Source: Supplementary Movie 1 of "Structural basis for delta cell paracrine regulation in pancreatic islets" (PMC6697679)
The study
The authors examine the structure and activity of somatostatin-secreting delta cells in pancreatic islets, and how they may regulate other islet cells, using calcium imaging in living mice, optogenetics and light and electron microscopy.

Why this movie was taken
It records delta cells in an animal under resting conditions (fasted, resting blood glucose 7-9 mM), without glucose stimulation. Islets from SST-GCaMP3 mice, which express the calcium sensor GCaMP3 in delta cells, were transplanted into the anterior chamber of the eye of C57BL/6 host mice and imaged about one month later in the anaesthetised host by two-photon microscopy. There is one panel. GCaMP3 signal rises with cytoplasmic calcium; it is shown in a false-colour scale, apparently from black and purple (low) to red and orange (high), though no colour key is given. Raw data were acquired at 1 frame per second, each frame covering one islet volume; playback is at 15 frames per second. The file has 474 frames and no printed clock. Scale bar 10 µm.

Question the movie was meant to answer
What is the calcium activity of individual delta cells in the living animal at rest, and how do the cells compare with one another over time?

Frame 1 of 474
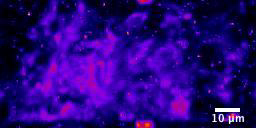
Delta cells are the islet's somatostatin source, and the movie asks how active they are one by one in a living, fasted animal. GCaMP3 is expressed only in these cells, so the beta cells, alpha cells and capillaries around them should contribute little signal, and the dark gaps between labelled patches are probably such neighbours. From other work, delta cells are electrically excitable: depolarisation opens voltage-gated calcium channels, stores in the endoplasmic reticulum can add to the rise, and calcium triggers exocytosis of somatostatin, which restrains nearby insulin and glucagon secretion. Delta cells can also extend processes that reach several neighbours, and some elongated signal here may be such processes, though single cells are hard to outline. After a month in the eye, the graft is normally revascularised, so the cells sense circulating glucose, hormones and nutrients.

At this moment, calcium already appears uneven. Most labelled tissue shows low to intermediate GCaMP3 signal, while two compact regions at opposite edges of the field are near the top of the scale and a third, roughly cell-sized one is moderately raised. These may be cells caught during calcium rises at rest, but a single frame cannot separate activity from differences in sensor expression or depth; changes over time will.

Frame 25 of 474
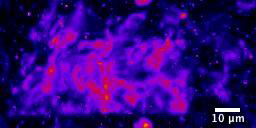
Delta cells fire calcium rises with no glucose stimulus, first in an overlapping group and then in turn. After a brief burst left of centre and a rise in a cell near the upper edge, the moderately raised cell at the lower right of the cluster jumps to the top of the scale within 1 s, about 20 µm across with its arms, and decays over about 4 s. An elongated central cell some 27 µm away starts to rise in the same seconds but peaks 3-4 s later, then falls abruptly. Signal elsewhere lifts modestly. The different time courses fit electrical bursts of different length opening calcium channels, perhaps with store release, and the overlap could reflect shared input or chance.

Local turns follow: a lower-margin cell, an upper-right cell, a pair of spots at the cluster's right margin that nearly reach the same peak, then a curved profile and a beaded left-side strand. Most has subsided by now.

The bright edge regions suggested earlier as active cells stay bright, so sensor content or autofluorescence fits better than a transient. Somatostatin release itself is not visible.

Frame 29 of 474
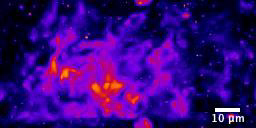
A central delta-cell profile that had been quiet releases a strong calcium burst. It lies about 19 µm from the elongated cell that fired earlier, so it is probably another cell joining the turn-taking. GCaMP3 jumps within one frame (about 1 s) in a compact core, extends a frame later into a branched profile about 22 µm across, then falls but stays raised now. The fast rise fits an electrical burst opening calcium channels. The slower fall probably combines calcium clearance with sensor kinetics. The branches could be processes of one cell invaded by calcium, or adjoining cells recruited a second later; this resolution cannot decide.

A smaller neighbour on the lower right rises with the burst and remains raised. As the centre declines, the slender strand at the cluster's left side, which fired about 5 s earlier, brightens again over two frames, so a resting cell can fire repeatedly. A compact profile beside it switches on abruptly. The intervening tissue stays low, so there is no visible travelling wave; independent firing or a delayed paracrine influence are both possible.

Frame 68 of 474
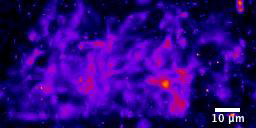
Different delta cells keep taking brief turns at firing, so resting activity moves around the islet instead of rising everywhere. The central burst has mostly gone within about 2 s, when a left-side group about 15 µm long bursts and clears, followed by a cell near the upper edge on the right. A branched profile at the upper centre then fires strongly, about 17 µm across, while a spot at the right margin, the elongated central cell and a strip toward the lower-right cell light up over the next few seconds. This partial recruitment ends within about 7 s and a quiet spell follows.

A left-side group some 20 µm across then fires around dark gaps that are probably unlabelled neighbours, and as it fades a compact site just below it reaches the top of the scale for about 2 s. Now a core with an arm is subsiding on the right, above the lower-right cell, which stays moderately raised throughout.

Jumps between distant sites favour independent excitability over a spreading wave, though the upper-centre episode may involve shared input. Calcium reaching long arms could support local somatostatin release, which is not measured here. The bright edge regions dim mostly on every second frame, which suggests imaging at the field edge rather than calcium.

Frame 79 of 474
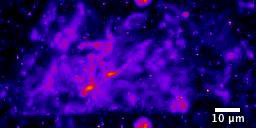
A branched delta-cell profile left of centre fires the strongest burst of this interval, while two small neighbouring sites stay raised much longer, so resting cells show both brief and sustained calcium activity. As the earlier right-side core fades, GCaMP3 rises in two narrow streaks a few micrometres long. About 5 s later calcium jumps around the lower streak, filling a shape roughly 25 µm long with a tapering upper arm, and has mostly cleared 2 s later. This fits a short electrical burst followed by rapid calcium removal; one cell with processes or overlapping cells could give that outline. The lower streak precedes and outlasts the burst, perhaps a locally active process, though tissue shifting into view could also make both streaks appear together.

A pair of cells at the cluster's right margin then brightens and subsides within about 2 s. Correction: the matching bright spots at opposite edges are probably one structure wrapped by image alignment, not two cells.

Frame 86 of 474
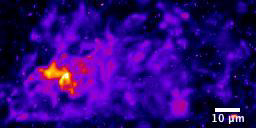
A delta cell group on the left side of the cluster has just fired, giving one of the strongest calcium rises so far, while activity at the two long-lasting streaks has ended. A compact site there brightens, dims a second later, then reaches the top of the scale by now, together with an arm to its left and a weaker extension below, about 18 µm across in all. A group at the same place, with much the same outline, burst about 55 s earlier, so this site fires repeatedly. A small first calcium rise followed by a fuller burst would fit a cell near its firing threshold, with voltage-gated channels carrying calcium into its processes; adjoining cells firing together would look similar.

The dip between the two rises is probably real: neighbouring tissue keeps its place, and the bright edge structure's blinking does not spread to the islet. The lower streak fades before the upper one disappears within about a second, compatible with calcium clearance in the two parts at slightly different times. The lower-right cell stays moderately raised, so this burst is local, without islet-wide recruitment.

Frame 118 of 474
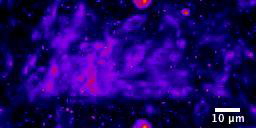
Delta cells keep taking turns, mostly on the left side of the islet, and sites that fired earlier become active again. First a slender upper-left profile bursts, with calcium high in a forked core and in a separate segment below, nearly 20 µm end to end. This probably reflects calcium entering a thin process, though two stacked cells would look similar. It is quiet within a second. After about 10 s of lull, an upper-centre profile, a curved left-side arc and small right-side sites rise together at modest levels, a possible partial recruitment. A branched group then fires around a dark, probably unlabelled neighbour and shrinks over 2-3 s to a short bar that fades.

The upper-left core fires again as the bar fades, and the arc brightens a second time once the branched group is quiet, so this is a new local rise rather than residual calcium. The upper-centre profile also returns for about 4 s. Such recurrence at separate sites fits intermittent, largely independent excitability.

By now these bursts have subsided. The steadily raised lower-right cell is missing, but the whole lower strip of tissue disappears with it along a sharp edge, so lost coverage or alignment explains this better than calcium falling.

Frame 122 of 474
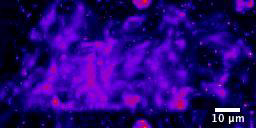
The delta cells are in a quiet spell. Over about 4 s no profile makes the abrupt, several-fold calcium jump seen in earlier bursts, and GCaMP3 stays low to intermediate across most of the cluster. The small changes in the left and central profiles are no larger than the flicker between neighbouring frames.

The main change is that the lower margin of the islet returns over the last two frames. The lower-right cell reappears with it, again moderately raised, along with a compact site at the lower left and a cell-sized patch between them. This supports the earlier reading that the lower-right cell was displaced from view rather than silenced, so its calcium or its sensor content probably stayed high throughout. Three separate sites emerging together with dim tissue around them fits tissue movement or realignment better than synchronous firing. The lower-left site does brighten further in the final second, which could be a small local calcium rise or simply its arrival in the imaged volume.

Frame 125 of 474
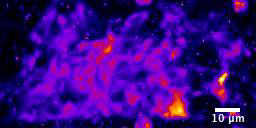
The quiet spell ends as several delta cells fire almost together, as in the overlapping group near the start and unlike the usual turn-taking. A branched profile at the upper centre rises first, with GCaMP3 increasing in two connected spots and holding a second later. Within that next second, the lower-right cell jumps from its moderate level to near the top of the scale, and an elongated profile at the right margin, about 20 µm away across a mostly dark gap, does the same. Signal also lifts modestly through much of the central and right cluster, while the left side changes little.

This could be a shared depolarising input, such as a circulating or paracrine signal, or chance overlap of independent bursts. The islet does not shift sideways at this moment, so lateral tissue movement does not explain the jumps. The lower-right cell has again fired above its raised baseline. The lower-left spot faded within a second, so it was a brief calcium rise rather than a sustained response.

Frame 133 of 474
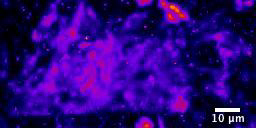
The near-coincident firing widens for one more second and then collapses, equalling the broadest recruitment of delta cells so far. As the upper-centre profile fades and the lower-right cell begins to fall, the right-margin profile spreads its high GCaMP3 signal into a branched shape. A slender left-side profile about 17 µm long jumps to the top of the scale, and a lower-central one rises with it. Active sites now span some 65 µm, so the left side was delayed rather than left out. The order skips between distant sites, which argues against a cell-to-cell wave; a shared input meeting cells of differing excitability, or chance overlap, remains possible.

Within about 2 s all of these bursts have subsided, and the lower-right cell is back at its moderate level. About 5 s after the peak an upper-left group bursts to the top of the scale, about 17 µm across, and fades within a second or two. Now a profile at the upper edge, about 12 µm across, has switched on alone. These look like local turns, although one upper-edge rise could also be the first member of a new group.

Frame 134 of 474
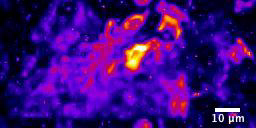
Several delta cells fire within the same second, so coordinated activity has returned about 9 s after the start of the previous wide event, and this is the broadest recruitment so far. The strongest response is in a centre-right cell: GCaMP3 goes from near baseline to the top of the scale across a body about 12 µm long, with a weaker arm reaching toward the right. Its dimmer core, and the rim-like signal in a cell above and to its left, fit a sensor that is largely excluded from the nucleus, as GCaMP3 often is in neurons (PMC5904127).

The upper-edge profile that switched on a second earlier now curves around a dark, probably unlabelled neighbour. Upper branches at the right margin rise strongly, and the lower-right cell rises modestly. The far left stays low or dims, so recruitment is regional at this moment. Repeated participation of the same right-side cells makes shared input more likely, though chance overlap remains possible. The islet keeps its position, so displacement is unlikely to explain so many separate jumps.

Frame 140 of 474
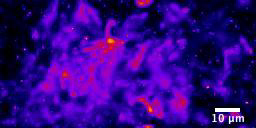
The coordinated event unfolds as a relay of delta cells that fire for different lengths of time. The centre-right cell holds its GCaMP3 peak for about 2 s, then declines over several seconds. As it and the curved upper-right cell fall, the right-margin cell peaks across its branches and clears within about 2 s. In that same second, a branched profile left of centre and two compact sites below the curved cell switch on and stay high for about 4 s. Longer bursts or slower calcium clearance could explain these plateaus.

At the far left, three spots about 10 µm end to end light up for one second, followed by patchier signal nearby. They could be swellings along one thin process, though tissue shifting into view could look similar. The left side therefore joined late, as in the previous wide event, so recruitment was broader than I described.

Most activity has now subsided, leaving a small hot spot in the left-of-centre profile, while a slender profile beside the lower-right cell has just switched on.

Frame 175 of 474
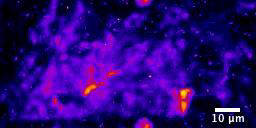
Delta cells return to scattered, local firing after the wide events, and cells that took part in those events fire again. Within 3 s the upper-centre profile flashes once more and a left-side site reaches the top of the scale. An upper-left profile and a right-margin spot almost 50 µm apart then overlap for about 2 s, followed by the curved arm on the left and an upper-right cell. A cell at the lower margin, up to 18 µm long with its arm, bursts and stays raised for about 5 s, and an upper-left edge profile fires before a lull. This sequence fits separate excitable cells, each clearing calcium within seconds.

The two narrow central streaks, the long-lasting pair seen earlier, then rise together and peak within a second or two, briefly lining up with spots farther along over more than 20 µm. The upper one has since dimmed while the lower remains strong, consistent with calcium handled locally along a process. Now two hot regions about 9 µm end to end light the flank of the lower-right cell. They are narrower than that cell's earlier bursts, so they could be one side of it, or an overlapping neighbour or process.

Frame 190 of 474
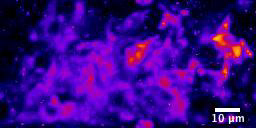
Delta cell activity moves from the left of the islet to the right, ending with several right-side cells raised together. The lower-right burst ends within about 2 s, back to its moderate baseline, so it was a true transient. The two central streaks meanwhile brighten and are joined by small spots into a line about 15 µm long, favouring a single calcium-filled process; it is quiet 3 s later. A compact left-side site then switches on, a second lights above it, and about 4 s after its first rise the first site reaches the top of the scale in a profile about 19 µm long with its weaker parts. A far-left profile follows a second later as this fades.

At the right margin, a dim strand links an upper body to a lower foot. The foot rises modestly and is back at baseline a second before GCaMP3 jumps across the body and the adjoining strand, in a branched profile about 25 µm long. The foot itself stays low then, so it and the body are probably separate cells, or compartments that fire independently. A central cell some 40 µm away is now strongly raised and an upper-right one moderately, while the left stays low. This regional grouping could reflect shared input or chance overlap.

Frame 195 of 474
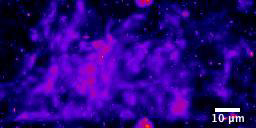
The grouped burst ends almost in step: the right-margin and central delta cells, about 40 µm apart, both drop from high to low GCaMP3 signal within the same second. Both still hold hot regions 1 s into the interval, while the moderately raised upper-right profile is already fading. A common end, after overlapping activity, adds some support for shared input, though two cells can also stop together by chance.

Within the right-margin profile, the thin strand dims first, a second before the main body. A thin process has a large membrane area for its volume, so it would probably clear calcium faster. The strand and foot stay dimly visible in place, as does the central cell's outline, so repolarisation and calcium removal explain the fall better than displacement.

The islet is now mostly quiet. The lower-right cell keeps its moderate baseline, and a slender profile left of centre shows only a modest rise.

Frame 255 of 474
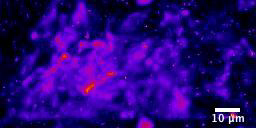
Delta cells keep switching between local firing and wider recruitment across this minute, and one left-of-centre cell gives one of the largest bursts so far. Early on, an upper-edge profile reaches the top of the scale, then small spots lift modestly across the islet, with a far-left profile for 1 s. A T-shaped upper-centre profile is active alone for about 4 s. About 10 s later a compact far-left cell, the right-margin body and an elongated profile above the lower-right cell are high together, some 85 µm apart with mostly low tissue between them; shared input or chance could explain this.

Two seconds later calcium saturates a zigzag profile left of centre, about 17 µm across at its hottest and 23 µm in all. Over the next 4 s it fades as adjoining sites to its lower left light up, so neighbours may be recruited in sequence. A narrow profile at the lower-right cell's flank then fires for a second, followed by an upper-right cell and a left-side arch.

Finally the paired central streaks return, linked by small spots, and flicker for more than 10 s, supporting a recurrently active process. A parallel beaded strand on the left joins them.

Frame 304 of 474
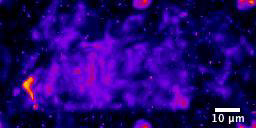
Delta cells join a relay of large bursts across the centre and left, then return to firing a few at a time. About 2-3 s in, GCaMP3 rises in a branched central profile about 20 µm long, with the paired streaks active below it. About 4 s later a chain on the left, nearly 30 µm long, is near the top of the scale; a second after that a central core with a downward arm and a band about 16 µm long toward the right are raised, and then a lower-central profile. The right margin stays dim, so recruitment is regional. The islet keeps its position, so these are calcium rises rather than displacement.

All this is quiet for about 10 s. The flank of the lower-right cell then fires with the same two hot regions as before, so they recur together, as one cell or a coupled pair might. A spindle-shaped central cell rises alone, followed by an upper-right cell and a spot below it. A second later an upper-left ring around a dark gap, a compact far-left cell and the right-margin foot are high together across some 75 µm, another partial grouping. Now a bent far-left profile about 10 µm long, seen briefly before, is the only strong response.

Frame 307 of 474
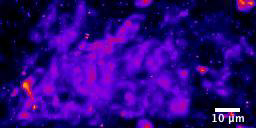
The far-left delta-cell profile probably fires two brief calcium bursts about 3 s apart. Its bent, hot GCaMP3 profile is gone within 1 s, stays absent for a second frame, then returns in the same place with nearly the same taper and the same small spot below it. The lower margin of the islet is also missing at first, but it reappears while the profile is still dark, and the rest of the islet keeps its position, so displacement explains the gap less well than calcium clearance followed by another burst. The same outline lit for single seconds in the second wide event and about a minute later, so short, repeated bursts seem to be this cell's habit. A shift in depth is not excluded.

Elsewhere, a slanting upper-centre profile brightens modestly over the last two frames in linked spots about 20 µm end to end, perhaps calcium entering a process. A compact site about 4 µm across, right of the main cluster, switches on only now. The lower-right cell stays near its moderate baseline, so there is no clear sign of wide recruitment.

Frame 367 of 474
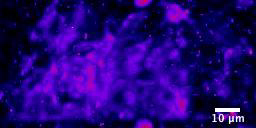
A left-side delta-cell group fires the largest local burst so far, and one of its members bursts again 3 s later, while most of the islet does not join. Early on a far-left profile, then an upper-right and a central cell, fire briefly; a quieter spell follows, broken by the right-margin and upper-right cells. About 29 s in, a compact lower-left site lights first, and a second later GCaMP3 saturates there and in the zigzag profile left of centre that burst about 110 s before. Together they span about 33 µm and curve around a dark gap that is probably an unlabelled neighbour. The earlier onset of one, and the second burst in the zigzag profile alone, favour two separately excitable neighbours, the second perhaps recruited by the first. The surrounding tissue stays in place, so displacement is unlikely.

An upper-left edge profile follows, then the right-margin body and strand stay high for about 3 s, and a pair of spots near the cluster's right edge reaches the top of the scale for 2 s. Now an upper-right cell is moderately raised beside a small spot that glows almost continuously, so that spot is more likely rich in sensor or autofluorescent. The lower-right cell keeps its raised baseline.

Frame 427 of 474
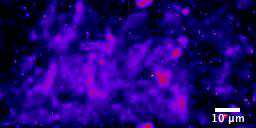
Delta cells continue to fire from scattered sites, with individual cells active again and no recruitment of the whole islet. Within the first seconds a left-side site and then the branched upper-centre profile fire; next the zigzag profile left of centre saturates, and the lower-right cell fires a strong burst above its raised baseline, peaking a second later. After a quiet spell, an upper-right cell and the pair of spots below it form a chain about 20 µm long, and the central spindle brightens modestly.

Activity then crosses the left side over about 8 s: sites at the lower margin, the far-left cells, a branched strand about 20 µm long that reaches the top of the scale, and finally a thin arch. This stepwise order could mean local spread between neighbours, or independent bursts. About 20 s later two compact lower-left sites fire and clear, and the zigzag profile bursts again 3 s afterwards.

On the right, a small oval site, perhaps a process or part of a cell, is raised for several seconds and again in the last two, while a spot above it flashes to the top of the scale for 1 s. A compact cell below it is active now. Neighbouring tissue stays in place, which favours calcium entry and clearance over displacement.

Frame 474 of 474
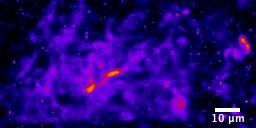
Delta cells are still firing in local turns as the movie ends. An upper-right cell fires first, and the lower-right cell rises modestly. The T-shaped upper-centre profile then bursts; about 4 s later an upper-left group some 23 µm across saturates around a dark gap for about a second, and a left-side group and a left strand fire in quick succession. After a short lull, the pair of spots at the cluster's right edge, including the small oval site, reaches the top of the scale together with the elongated central cell some 16 µm away, with weaker signal in branches above. The oval site is thus genuinely active rather than merely sensor-rich. Lower-left sites fire a few seconds later.

Now GCaMP3 is high in the paired central streaks, joined by a faint bridge into a line about 15 µm long, which again favours one recurrently active process. The right-margin profile's upper end is hot while its body and foot stay dim, supporting independent compartments or separate cells.

Overall, resting delta cells here show intermittent, uneven calcium activity, with occasional wider recruitment but no clear islet-wide synchrony. The source of any shared input and somatostatin release remain untested by this recording.

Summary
Delta cells are electrically excitable. From other work, depolarisation opens calcium channels, and the calcium rise drives somatostatin release, which restrains nearby insulin and glucagon secretion. GCaMP3 reports only the calcium step here, over about 8 min at the stated 1 frame per second.

Without added glucose, delta cells fired from the first seconds to the end. Most rises stayed clearly above baseline for only 1-2 s, few for more than 5 s, and active sites usually changed from moment to moment (for example, a left-side group at about 85 s). Three wider episodes, near 6-13 s, 125-127 s and 134-140 s, recruited cells tens of micrometres apart, with different onsets and durations. Smaller groupings followed near 190, 225, 258-264 and 298 s. Otherwise firing stayed local. A zigzag profile left of centre saturated at 227 s and again, with nearly the same outline, at 337, 340, 372 and 420 s. The lower-right cell kept a raised baseline but fired strong bursts above it at 7, 125 and 373 s. The imaged part of the islet stayed in register sideways to within 0.3-0.4 µm, apart from brief losses of its lower margin, so lateral movement does not explain the bursts.

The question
The movie answers this partly. Resting delta cells are active in vivo, and their activity is uneven. An upper-right site fired about 18 times in 474 s, whereas the centre-right and lower-right cells each fired only four clear bursts, and the zigzag cell fired five strong bursts, all in the second half. Cells mostly fire out of step, with occasional partial recruitment (clearest at 134-137 s) but no clear islet-wide synchrony.

Event counts are approximate because outlines overlap, depth shifts are not excluded and sensor content may differ. One islet without a stimulus cannot show how glucose changes this activity, and somatostatin release was not measured.

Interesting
First, distant cells sometimes fire within seconds of each other. When the traces of 18 hand-picked sites are shifted randomly in time, four or more coincide in at most 3 frames in 97.5% of trials, against 6 frames here. Outside the three wide episodes, coincidence is no greater than chance, so the smaller groupings need no shared input. Confidence is moderate, since the sites and episodes were chosen after viewing. In other work delta cells are driven by beta cells through gap junctions (PMC5767697), one possible route; circulating or neural signals are others. Blocking candidate inputs would test this.

Second, the paired central streaks recur together, sometimes joined by a faint bridge (70-79, 166-179, 244-256, 474 s). They follow each other more closely (correlation 0.58) than spots beside them do (0.21-0.28), which suggests one process. Mouse delta-cell processes can reach 27 µm and release somatostatin (PMC7909827), so local release is possible. Sparse labelling and electron microscopy of the same cell would test this.

Third, the lower-right cell keeps a raised signal yet bursts above it. It could be a more depolarised cell or simply richer in sensor. Narrower two-spot bursts on its flank (175, 279 s) may belong to an overlapping neighbour. The pattern is clear but its cause is not. A calcium-insensitive reference, with patch recording in islet slices, could separate these.

